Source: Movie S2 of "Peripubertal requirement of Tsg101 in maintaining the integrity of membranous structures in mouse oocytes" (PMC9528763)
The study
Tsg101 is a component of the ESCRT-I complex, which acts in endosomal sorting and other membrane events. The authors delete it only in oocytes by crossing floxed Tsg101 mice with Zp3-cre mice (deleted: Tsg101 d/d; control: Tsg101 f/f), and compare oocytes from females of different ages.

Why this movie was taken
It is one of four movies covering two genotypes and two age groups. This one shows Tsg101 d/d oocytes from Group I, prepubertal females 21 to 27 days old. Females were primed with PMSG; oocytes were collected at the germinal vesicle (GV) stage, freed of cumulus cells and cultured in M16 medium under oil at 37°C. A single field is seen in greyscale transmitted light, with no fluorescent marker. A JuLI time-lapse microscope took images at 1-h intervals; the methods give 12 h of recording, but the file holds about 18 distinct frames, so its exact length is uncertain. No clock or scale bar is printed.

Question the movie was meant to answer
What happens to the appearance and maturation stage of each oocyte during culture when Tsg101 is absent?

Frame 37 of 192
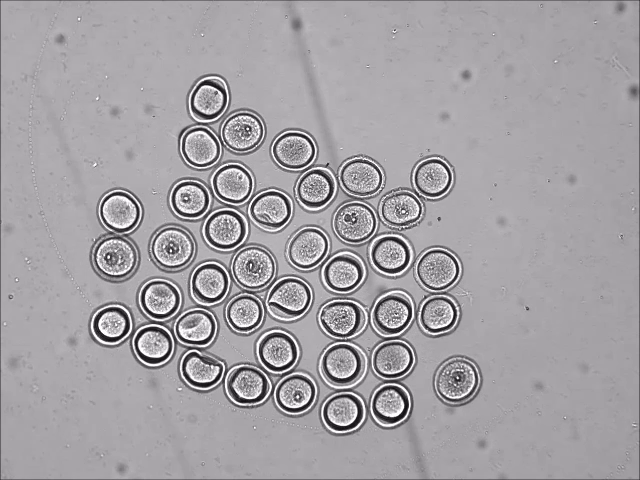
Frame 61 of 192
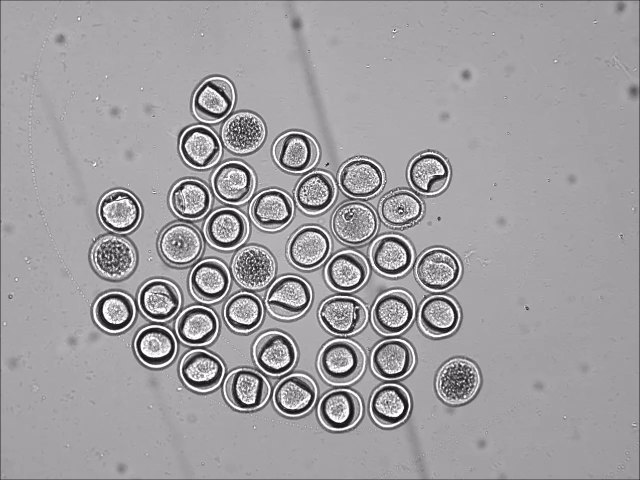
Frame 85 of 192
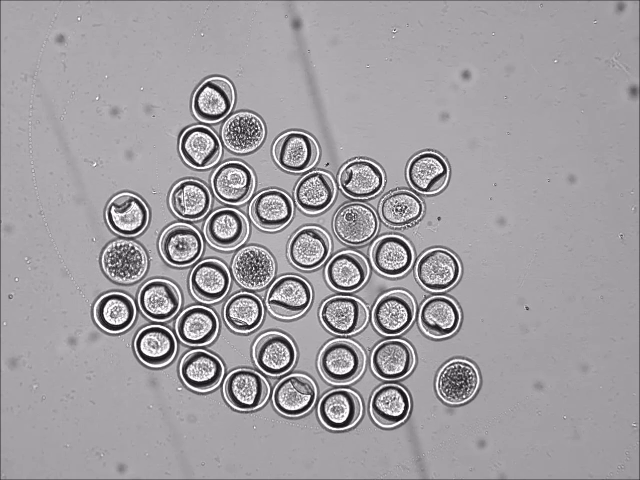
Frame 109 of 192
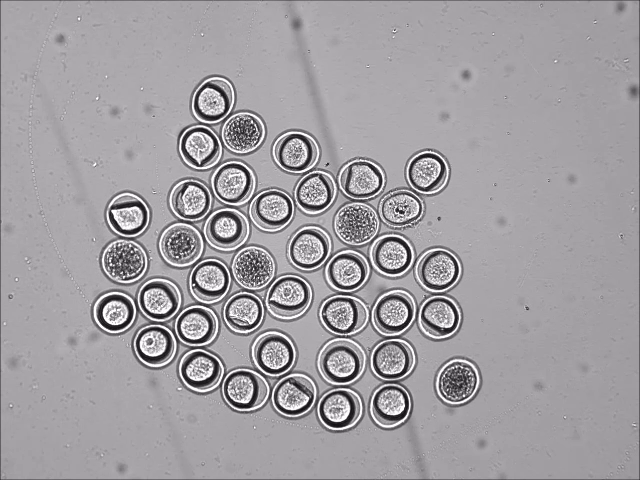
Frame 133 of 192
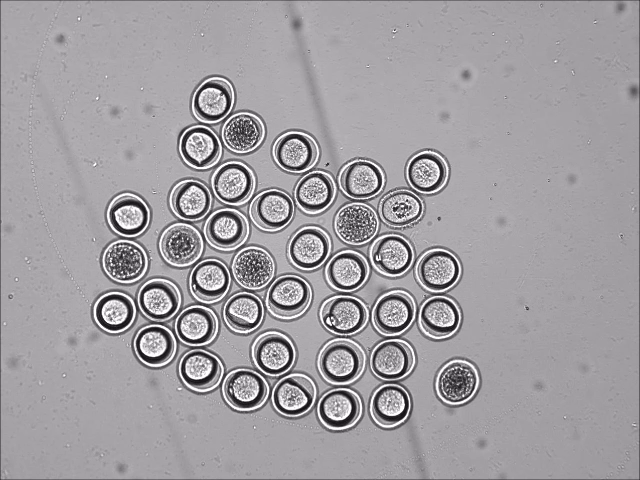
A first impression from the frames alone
Collapse strikes only oocytes slow to dismantle the germinal vesicle and stops before the polar body wave. Seen: all six oocytes that turn into dark granular discs belong to the minority of about nine still showing a nucleolus at frame 37. None of about 31 that had already lost it collapses. Two die in the image starting at frame 49, two at 61, one at 97 and one at 109; none dies later, through anaphase. Each switch takes one image interval or less. Inference: either a pre-existing defect causes both poor CDK1 activation and lysis, or nuclear breakdown moves the cell out of a vulnerable state. The second is the less expected idea, since GV-stage endosome and lysosome organisation is remodelled at meiotic resumption. The companion control oocytes reportedly do not collapse, but there is one field per genotype.

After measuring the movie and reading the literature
Only late-maturing Tsg101-deleted eggs burst in culture
In one dish of 40 young mouse eggs lacking Tsg101, all six that burst came from the nine still showing a nucleolus in the second image; on average the six already looked grainier at the start, which suggests, but does not prove, that they were defective beforehand.

Tsg101 helps cells sort endosomes and mend their surface membrane. The source paper treats oocytes from young deleted mice as essentially normal, with about one in ten degenerating. This movie lets that minority be followed cell by cell. Cause cannot be tested here: there is no marker, no drug hold at this age, and no second young deleted field.

The first reader's count holds. Forty oocytes start with a nucleus; in the next distinct image (frame 37) nine clearly keep a nucleolus. Six of those nine, and none of the other 31, become dark granular discs, at frames 49, 49, 61, 61, 97 and 109. Chance alone is unlikely even with two ambiguous cells counted as slow (p = 2e-5 and 1e-4), though scoring was not blind. The file holds 14 distinct images, so hours are approximate.

Details need correcting. One doomed cell shrinks over about three images before collapsing, and in three of six a nucleus is not clear just before lysis. Two of the three slow survivors break down one image later; the third fills with vacuoles.

Being slow is not lethal in itself. About six of six slow control oocytes of the same age survive, as do about four of four in the older control. In the older deleted movie most viable oocytes keep the nucleus for hours and many shrink, darken or lyse.

I favour, at about 65%, a subset already abnormal at collection. In the first image the six are grainier, darker and have more central nuclei as a group (p = 0.02-0.04, uncorrected). Against this, size does not differ, nuclear position does not separate doomed from surviving slow cells, and a combined score ranks the six 2-5, 11 and 22, with survivors at 1 and 6-10. That they are early members of the older phenotype is inference.

The livelier idea, that breakdown rescues cells, is weakened by the paper's older-age data. At least 13 of 18 newly shrunken or degenerated oocytes had already broken down (arithmetic on). Arrest with IBMX went with more shrinkage or degeneration (25/39 v 25/72, p = 0.005) but not more lysis (1/39 v 5/72), across separate experiments.

The paper shows the discs in Fig. 1 and counts them, but the passages I read do not link them to breakdown timing; eight searches found no closer report. What is left as new is a per-cell association in one field, with a mainly ordinary explanation.

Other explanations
1. Nuclear breakdown moves the cell out of a vulnerable state (causal protection), about 15%. For: 0 of 31 prompt cells died. Group II deleted oocytes held with IBMX at 37°C for 9 h were 25/39 shrunken or degenerated, against 25/72 at 8-10 h without IBMX (Table S2), p = 0.005 (my comparison across separate experiments); controls in IBMX were 34/34 GV. Against: the IBMX excess is shrinkage, not lysis (degenerated 1/39 v 5/72, p = 0.66). In Table S2 shrunken plus degenerated rises by 18 between 5 h and 8-10 h while GV falls by only 5, so at least 13 of 18 had already broken down (arithmetic on); breakdown is not generally protective in Group II. The left-edge cell had apparently lost its nucleolus before lysis. Needed test, not possible here: IBMX or milrinone hold and staggered release in Group I.

2. Less-grown or NSN oocytes, or handling damage, independent of Tsg101, about 18%. For: granular cytoplasm; unprimed prepubertal ovaries contain many NSN oocytes. Against: normal cytoplasm radius; no such discs in control fields; 0/138 degenerated Group I controls; mice were PMSG-primed. Needed test, not possible here: chromatin staining before culture.

3. Imaging or compression artefact, about 1%. Lysed discs persist and are in focus; the held first image does not affect later changes.

'Poor CDK1 activation' is untested.

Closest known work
Nearest, opened: PMC9528763 (source). Same oocytes; reports the degenerated fraction and GV-stage shrinkage under IBMX. Left as new: the per-cell link, in one field, between late nuclear breakdown and lysis (6 of 9 v 0 of 31), and the weak first-image differences.
PMC4913248 (opened in part): says oocytes must leave NSN before full meiotic competence, and that harsh holding lowers maturation with apoptosis; same idea that poor oocytes mature badly and are damaged; no Tsg101, no per-cell lysis timing.
PMC11913445 (opened in part): endosome-lysosome assemblies enlarge and move to the periphery from GV to MII; supports remodelling at maturation; the passages read do not test survival.
PMC9562117 (abstract in search; one passage opened): mouse GVBD averages 0.91 h, so most cells losing the nucleus by the second image is ordinary.
PMC7125192 (abstract only): extra-soft oocytes are a common natural defect; gives aneuploidy, not lysis.
PMC12199313 (abstract only): Zp3-Cre Pabpn1 loss blocks GVBD; the excerpt reports no lysis.
Eight searches found no paper linking breakdown timing to lysis in ESCRT-deficient oocytes.

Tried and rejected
Cytoplasm radius (p = 0.89) and edge contrast (p = 0.90) do not separate doomed from surviving cells, so small size was rejected. Nuclear position does not separate doomed from surviving slow cells (p = 1.0). The combined first-image score is not a reliable predictor: survivors hold rank 1 and ranks 6-10. Immortal-time bias: slow status is set at one landmark image preceding every death, so it does not create the association. A duplicated-frame artefact affects only frames 8-36. Of eight control candidates, two were not convincing when enlarged and were dropped. The dark-rim measure at frame 37 is partly optical and overlaps with survivors, so it is not main evidence.

